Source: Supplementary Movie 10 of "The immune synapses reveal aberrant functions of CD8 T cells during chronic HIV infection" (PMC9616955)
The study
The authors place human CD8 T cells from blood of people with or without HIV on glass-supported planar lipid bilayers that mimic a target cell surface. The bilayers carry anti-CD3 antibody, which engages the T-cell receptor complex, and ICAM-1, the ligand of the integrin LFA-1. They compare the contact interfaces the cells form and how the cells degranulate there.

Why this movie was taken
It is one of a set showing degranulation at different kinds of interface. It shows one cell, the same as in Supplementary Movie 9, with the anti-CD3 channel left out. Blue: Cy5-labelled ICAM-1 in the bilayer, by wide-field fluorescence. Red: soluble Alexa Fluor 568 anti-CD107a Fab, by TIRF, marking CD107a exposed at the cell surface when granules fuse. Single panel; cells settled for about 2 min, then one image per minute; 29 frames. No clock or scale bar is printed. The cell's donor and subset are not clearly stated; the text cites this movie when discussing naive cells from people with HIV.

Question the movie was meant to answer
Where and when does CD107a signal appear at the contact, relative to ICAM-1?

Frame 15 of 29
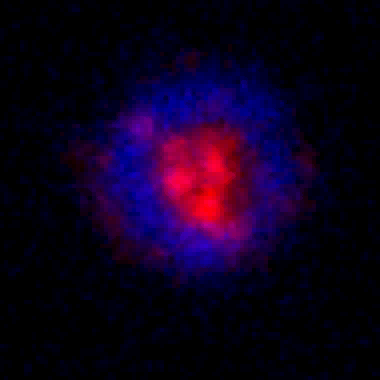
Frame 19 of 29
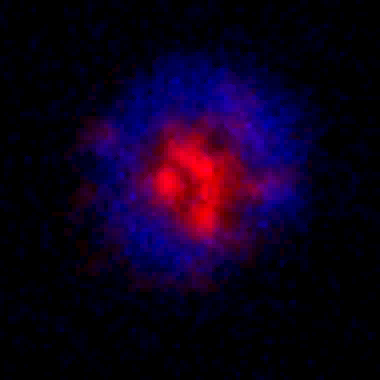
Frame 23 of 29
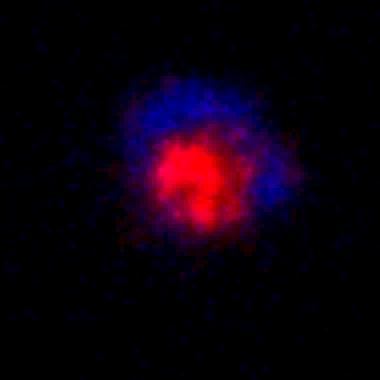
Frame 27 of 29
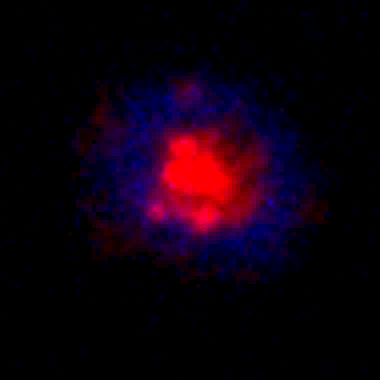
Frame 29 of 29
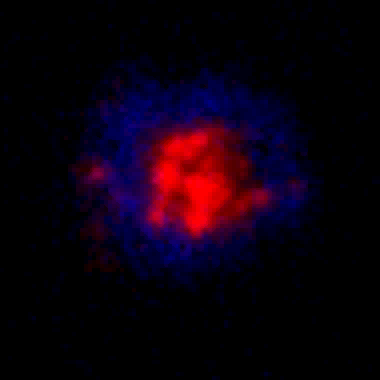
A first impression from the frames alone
Central CD107a keeps returning to one layout around the same small gap for about 15 min. The notes stress reworking of foci every minute. Across the close-ups, however, a bright site near the lower pole of the centre is present in most images from frame 15 on, and a CD107a-poor gap between it and the inner-edge focus reappears in nearly the same place (about frames 14, 19, 21, 22, 26 and 29, and as a notch in 23). Free diffusion of exposed CD107a should erase such a pattern between images. Inference: the sites may be anchored fusion sites, CD107a-bearing material stuck on the bilayer, or Fab-carrying endocytic compartments held near the membrane. The gap could be a TCR-rich patch, a membrane fold, or an actin structure that excludes CD107a.

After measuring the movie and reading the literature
Exposed granule protein keeps one broad layout
In one killer T cell of three examined, the granule protein exposed at the centre of the contact keeps roughly the same patchy layout for about 10 minutes while individual spots flicker, but the small dark gap within it is not reliably fixed.

The central claim rests on one cell of three, and no test of cause was possible.

A CD8 T cell with a mature synapse exposes CD107a at the centre of its contact. The first reader saw a few bright places around one small gap return for about 15 minutes. The broad layout does return. A map made from frames 14-20 matches six of the eight frames 22-29 better than any rotation of them; the reverse works in four of seven. Frames at least five minutes apart correlate at 0.36, against a maximum of 0.13 for rotated frames, and random spots in the same blurred envelope reach only 0.10 where the data give 0.31.

The finer claims are weaker. A gap placed from frames 14-20 is absent from all eight later test frames; placed from the later frames, it appears in four of seven earlier ones. Individual sites do not stand out clearly when chosen and tested on separate frames. Counts of 10-13 in 16 come from sites chosen on the same frames. Frames 28-29 no longer match, and at 14-15 minutes the raw correlation is 0.14 and -0.11. So roughly ten minutes of one layout is shown, not fifteen around a fixed gap. Frames 2-7 are anticorrelated with the late map, which argues against fixed illumination, although frame 1 resembles it.

Movie 9 gives the CD3 channel. Its hole lies about six native pixels from the gap, and CD3 at the gap is ordinary, so a TCR-rich gap is not supported. The CD3 pattern persists too.

A freely mixing membrane pool should spread across the centre within a minute (inference). Retained granule membrane, topped up at overlapping places, fits best. Repeated fusion, vesicles stuck beneath the cell and Fab in endosomes remain open. Drift is not measurable, so cell and bilayer frames cannot be separated.

The focal cell shows no repeat; the multifocal cell loses its pattern with time. Both are dim, and no second mature cell was filmed.

The paper reports central, focused, rising release; Fig. 6e shows persistent streaks without comment, and Fig. 7 and Supplementary Fig. 12 give 30-minute values. The nearest paper, in NK cells, reports membrane order held at fusion sites for five minutes (PMC8330931); CTL secretion also has preferred subdomains (PMC9184626). What remains is a multi-site layout in one CD8 T cell over about ten minutes: a modest new case of a known behaviour.

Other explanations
(1) Repeated fusion at preferred places, with dispersal between images, about 20%. For: lower focus swells in frame 20. Against: several sites would need renewing nearly every minute. (2) CD107a-bearing vesicles or debris stuck under the cell, about 15%. For: position fixed with the cell nearly still. Against: flicker. Red and CD3 offsets are not significantly correlated (r 0.10 and 0.30, n=15), and shift-fitted r is no better than for rotated frames in 8 of 16 frames, so drift is not measurable and cell frame cannot be told from bilayer. (3) Fab in endocytic compartments near the membrane, about 10%; not testable. (4) CD3 arrangement as a common template, about 5%: the CD3 pattern also persists (r 0.49, null max 0.22; also in the focal cell), so persistence is not special to CD107a; but the two maps barely match. Gap as a CD3-rich patch: not supported, CD3 there averages the 43rd percentile, and the CD3 hole is about 6 px away near (42-43,48). The middle site is in low CD3 (19th percentile), the left in high (75th). (5) Membrane fold or actin: no marker; cannot tell. (6) Smooth stable envelope plus random spots: does not reproduce it in simulation.

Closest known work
Nearest: PMC8330931 (opened, passages): NK line, LAMP1-pHluorin TIRF; raised lipid order stays at degranulation sites without diffusing for 5 min, and it cites prolonged granule-membrane patches. Same: granule membrane stays where it fused. Differs: NK cells on glass, single sites, 5 min, lipid order measured. Left as new: a multi-site CD107a layout recurring over about 10 min in one CD8 T cell on a fluid bilayer. PMC3172191 (opened, passages): pHluorin-LAMP1 degranulation in low-actin spots of NK cells; no persistence time found in what I read. PMC9184626 (opened, passages): CTL pHluorin-Lamp1 events cluster at ICAM-1/pMHC spots under LFA-1 force; secretory domains smaller than the synapse; event positions, not a kept layout. PMC3831147 (opened, passages): review, complete and incomplete fusion and recycling. PMC7519227 (opened, passages): NK vesicles left behind after cell removal; CD63. PMC4546685 (opened, passages): CTL fusion by granzyme B. PMC8873490, PMC6748831, PMC11655906: abstracts only.

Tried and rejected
Cannot be run here: FRAP, Fab quenching, cell removal, fast imaging, a second mature cell. Went against: fixed gap out of sample (0/8 forwards, 4/7 back), single sites out of sample, frames 28-29, raw lags 14-15, ICAM-1 registration, frame 1 resemblance. My earlier reading of a 1-3.5 px drift in frames 14, 15, 20, 28, 29 is withdrawn: rotated frames fit as well after shifting in each of them. Other cells: focal late r 0.06, below null 95% 0.10 (CD3 positive control 0.61); multifocal 0.31 raw, falling from 0.44 to about 0.1 with lag; >=5 min 0.18 raw (null 95% 0.21), -0.03 on CD3. Rejected: random spots in a fixed envelope. Duplicated frames: lag-1 r 0.64, not 1.

